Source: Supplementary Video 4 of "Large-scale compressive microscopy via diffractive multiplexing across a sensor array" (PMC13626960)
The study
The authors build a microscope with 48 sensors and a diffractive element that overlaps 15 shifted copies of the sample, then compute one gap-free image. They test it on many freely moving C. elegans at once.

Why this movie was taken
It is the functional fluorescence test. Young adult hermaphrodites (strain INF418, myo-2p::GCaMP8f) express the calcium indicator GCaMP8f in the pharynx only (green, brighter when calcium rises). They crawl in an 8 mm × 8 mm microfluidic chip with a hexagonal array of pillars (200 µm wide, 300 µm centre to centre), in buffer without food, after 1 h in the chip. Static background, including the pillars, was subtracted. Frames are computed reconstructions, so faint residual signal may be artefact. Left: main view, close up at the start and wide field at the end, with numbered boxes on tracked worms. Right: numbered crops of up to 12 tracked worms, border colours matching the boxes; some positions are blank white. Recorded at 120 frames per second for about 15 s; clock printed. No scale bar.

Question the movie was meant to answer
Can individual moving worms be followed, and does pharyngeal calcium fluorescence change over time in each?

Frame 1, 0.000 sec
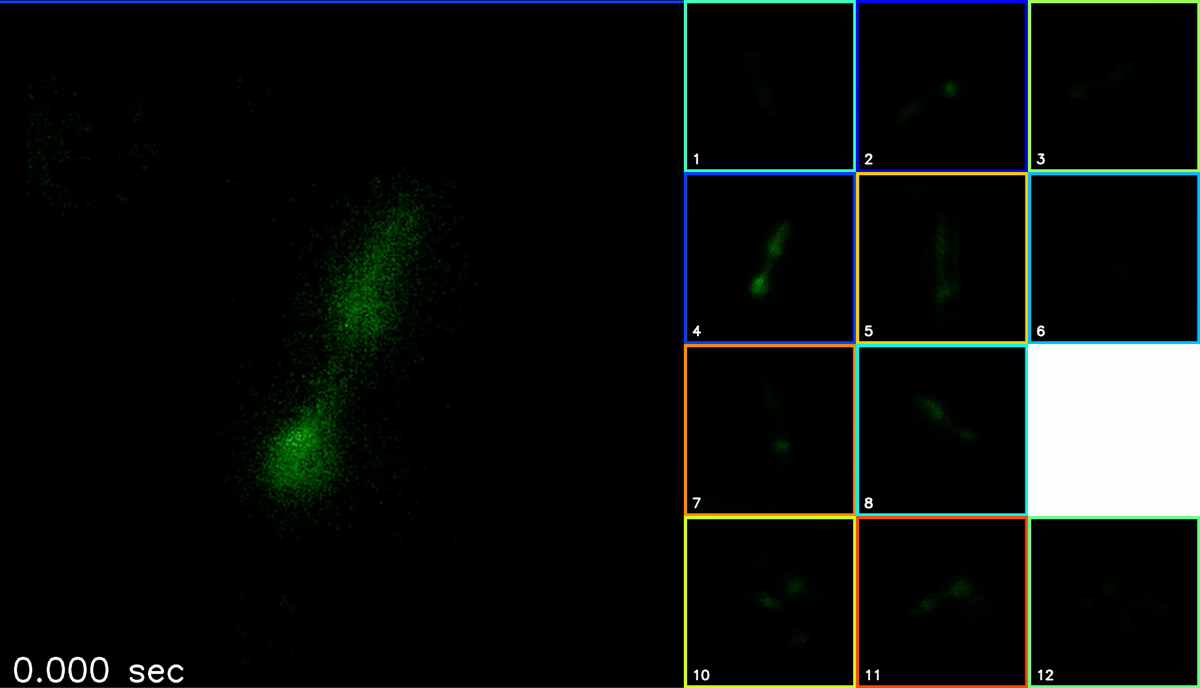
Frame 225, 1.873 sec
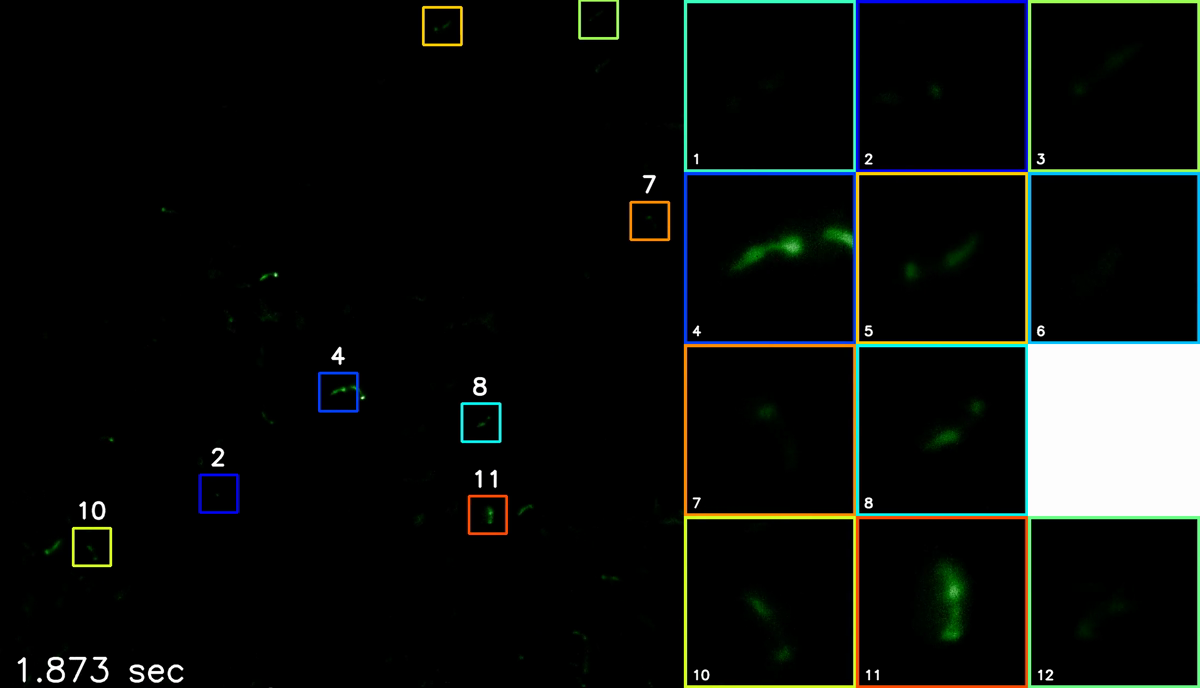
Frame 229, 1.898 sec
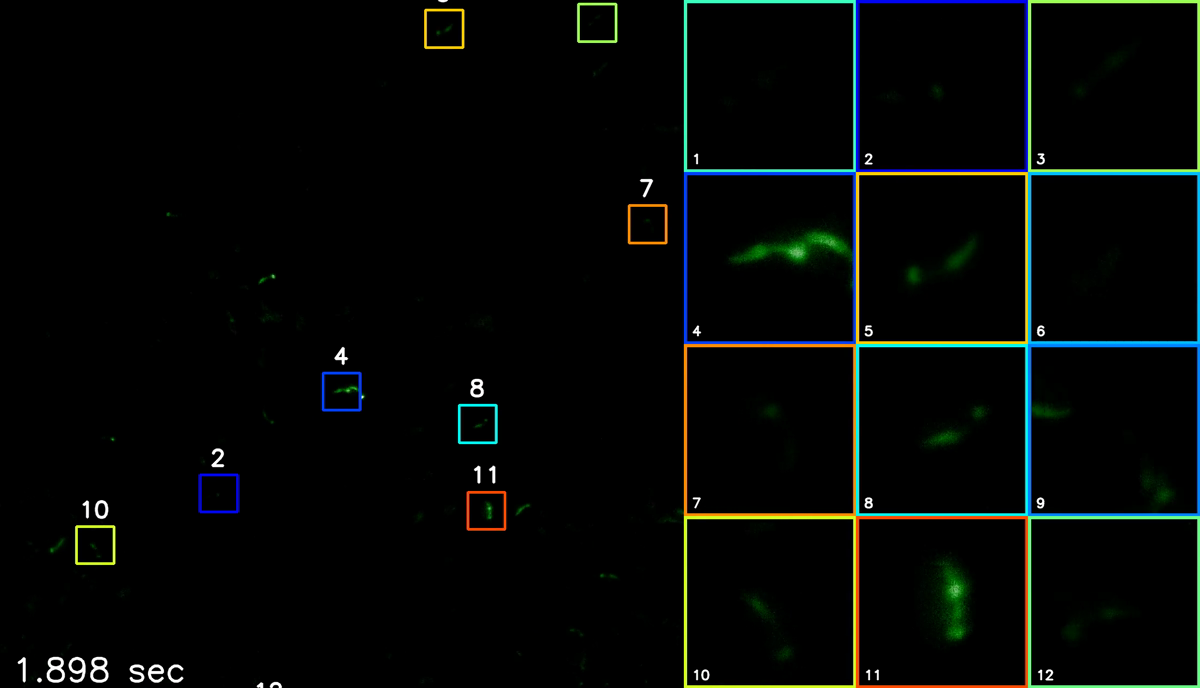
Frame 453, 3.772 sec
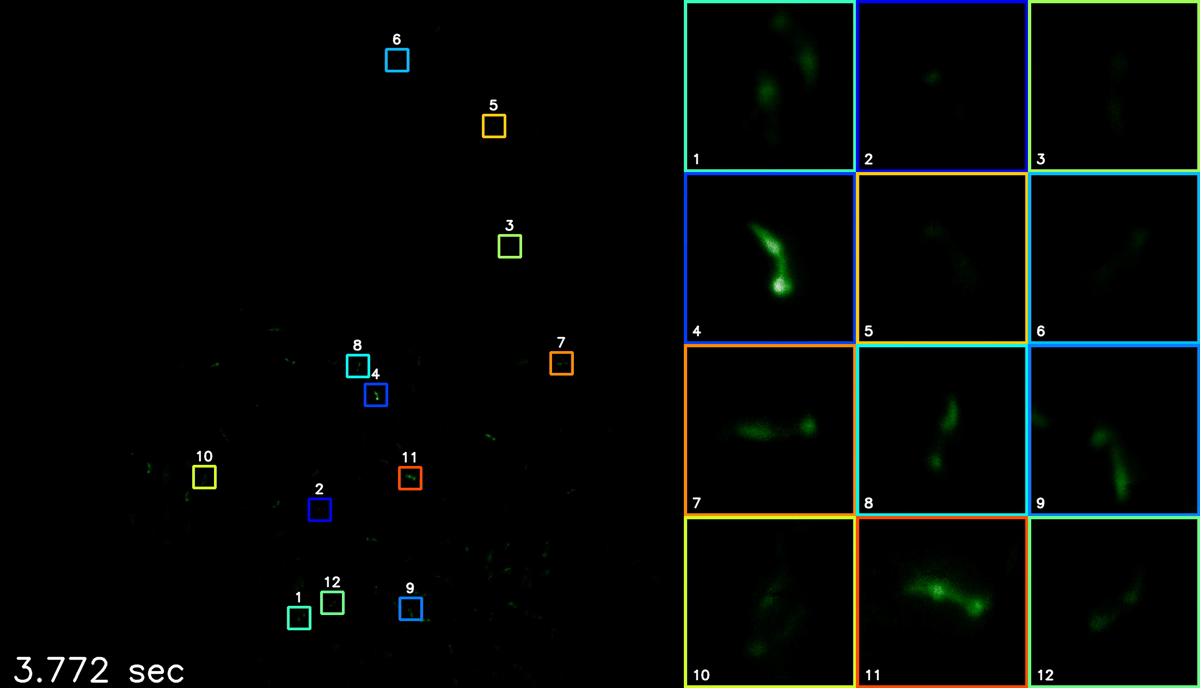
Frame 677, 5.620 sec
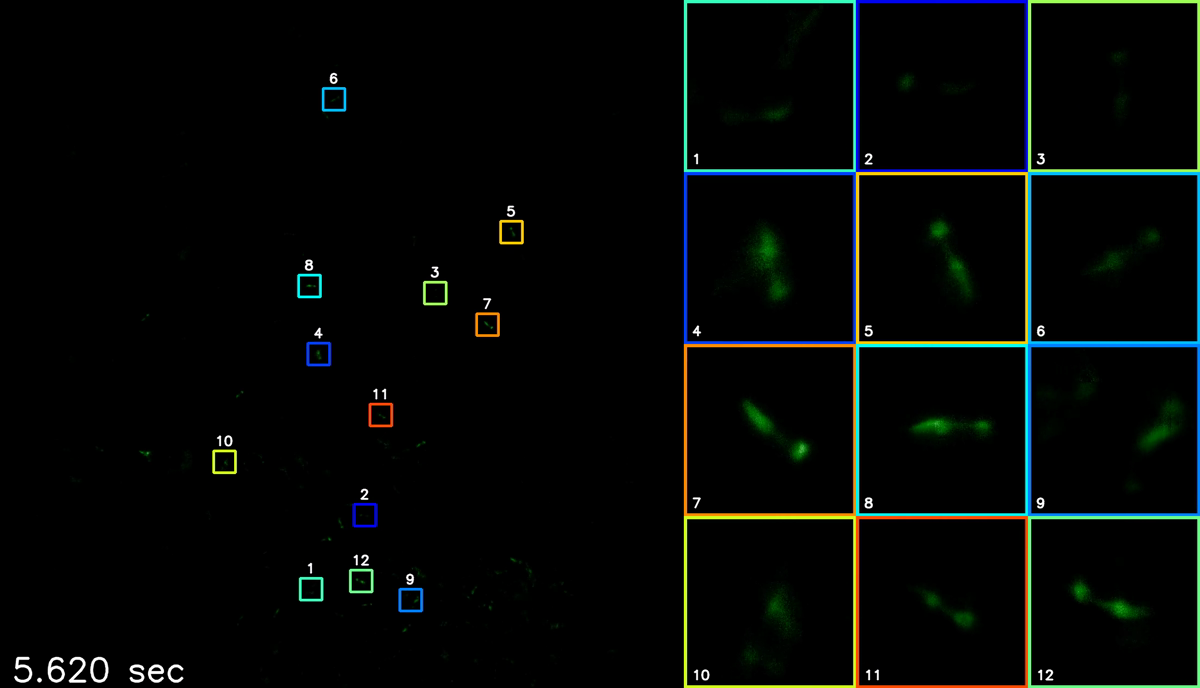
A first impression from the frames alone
Population-wide time course: quiet start, staggered onset of pumping within a second, then a long decline. The notes record no pump in the first 0.2 s, then first pumps spread from 0.3 to 0.95 s. Rate peaks a little above two pumps per worm per second (about 2-5.6 s) and falls to rare pumps after 13 s. Animals already in the chip for 1 h should not share a time zero unless something started with the recording. Established: short-wavelength light can inhibit pumping and then evoke a burst. Inference: the excitation light may drive this arc, so the assay might perturb the behaviour it reports. The start of illumination is not documented, and falling detectability could exaggerate the decline.

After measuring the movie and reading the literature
Starved worms start pumping together as recording begins
In one 15-second recording, 10 of the 11 worms followed from the first frame begin to pump their throats between 0.2 and 0.8 seconds after it starts, and all 12 tracked worms later slow down; the blue imaging light may have set them off, but this was not tested.

No test of cause was possible: this is one fluorescence recording, with no frames before illumination, no documented light onset or power, and no mutant. What follows separates what is seen from what is inferred.

Seen. None of the 11 worms tracked from frame 1 begins a detectable pump in the first 0.175 s, and 10 of 11 begin between 0.175 and 0.75 s. The eleventh is too dim to judge, and injected pumps at 0.15 s could be found in 9 of those 11. Pumping then stays at about 2.2-2.8 per worm per second until 7 s, drops to about one, and nearly stops in the last second. All 12 worms are slower late than early (1.06 versus 2.37 per second, p = 0.0005). The unreconstructed sensors of the same recording show the same arc, though a few tiles do not.

Fading explains part of the fall, not most. Injected pumps were recovered 94% of the time at 8-11.5 s and 87% later, but worm 4 and, late on, worm 5 fail this test, so their decline is exaggerated.

Heads were also calmer at the start: slower rotation in the first 0.3 s in 7 of 8 measurable worms, and 7 of 7 when pump-related brightness changes are excluded. Worm 1 shows no such change in the full set. Raw green dark-field motion has no start-up ramp; the six dark-field crops are equivocal, slightly calmer in the first 0.3 s. Strain, chip and lens differ, so this is a weak control.

Inferred. After an hour in the chip worms should share no time zero. Onset of the blue lamp is the likeliest cause, about 55%. Against it, the known light response begins by stopping pumping, and the plateau here equals the published off-food rate of about 2-2.5 Hz. A brief freeze before frame 1 followed by recovery to normal is a serious rival, and chance is not excluded by one recording.

The source paper plots individual traces in Fig. 4e according to its caption, but describes no shared onset or decline. I could not view that figure. The nearest opened paper, PMC8331187, shows light-driven stop-then-burst pumping in worms with food. What is left as new is narrow: a joint rise and slow fall in starved worms under imaging light. Infrared scoring of pumping before and after lamp onset, in wild type and lite-1; gur-3 mutants, would decide it.

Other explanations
1. Light or another event before frame 1 briefly STOPPED the worms, and the first second is recovery to ordinary off-food pumping (about 20%). For: still heads, quiet pharynges, plateau at the known off-food rate. Against: does not by itself explain the fall after 7 s. Not separable without frames before light onset.
2. A non-light trigger at start (lamp heat, vibration, flow) (about 10%). For: none is excluded by the paper; Video 2 is slightly calmer at its start. Against: Video 1 motion is flat.
3. Chance alignment of irregular off-food bouts (about 10%). For: only one recording; off-food pumping is irregular; the sharp silence lasts only about 0.2 s. Against: about 1e-4 for the silence (overstated), 12 of 12 declining.
4. Bleaching, vignetting or focus loss as sole cause of the decline (about 4%). For: worms 4, 5, 8 lose detectability. Against: 94% and 87% of injected pumps recovered overall. Cannot explain the start.
5. Reconstruction, clock or tracking artefact (about 1%). Against: same arc in raw sensors; pump width stable at 0.15-0.19 s.

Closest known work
Nearest: PMC8331187 (opened in passages). Same: short-wavelength light changes pumping within seconds, in phases. Differs: 365 nm, worms with bacteria, pumping stops first and then bursts. 
PMC9462848, PharaGlow (opened in passages). Same: asks if imaging light alters feeding in populations; gives the off-food rate of about 2-2.5 Hz. Differs: 500 nm at 0.24 mW/mm2; mild avoidance, no pumping-rate change with colour; no start-of-light time course in the passages read.
PMC11457936 (opened): source of strain INF418; on food; no light-onset effect in the passages read.
PMC5296638 (opened in passages): feeding in bursts with pauses; no shared start.
PMC13110406 (abstract only): UV/blue light rouses drug-paralysed worms through LITE-1; movement, not pumping.
Left as new: only a quiet start, joint rise of pumping and head movement within about a second, and slowing over 15 s, in starved worms under GCaMP excitation, from one recording.

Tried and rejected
Decline as pure loss of detectability: rejected overall by injection, retained as a contributor in worms 4, 5, 8. Reconstruction artefact: rejected with raw sensors. Slowed clock: rejected by pump width. Rotation ramp caused by pump brightness changes: rejected, 7 of 7 in brightness-stable frames. Double counting in merged boxes 7/10 and 2/12: removing it leaves the curve. Whole-frame Video 2 and raw-fluorescence decorrelation: confounded by zoom, and by pumping and dimming. My first dark-field control had not removed static pillars; repeated with them removed. Checks ended in errors and were rerun.

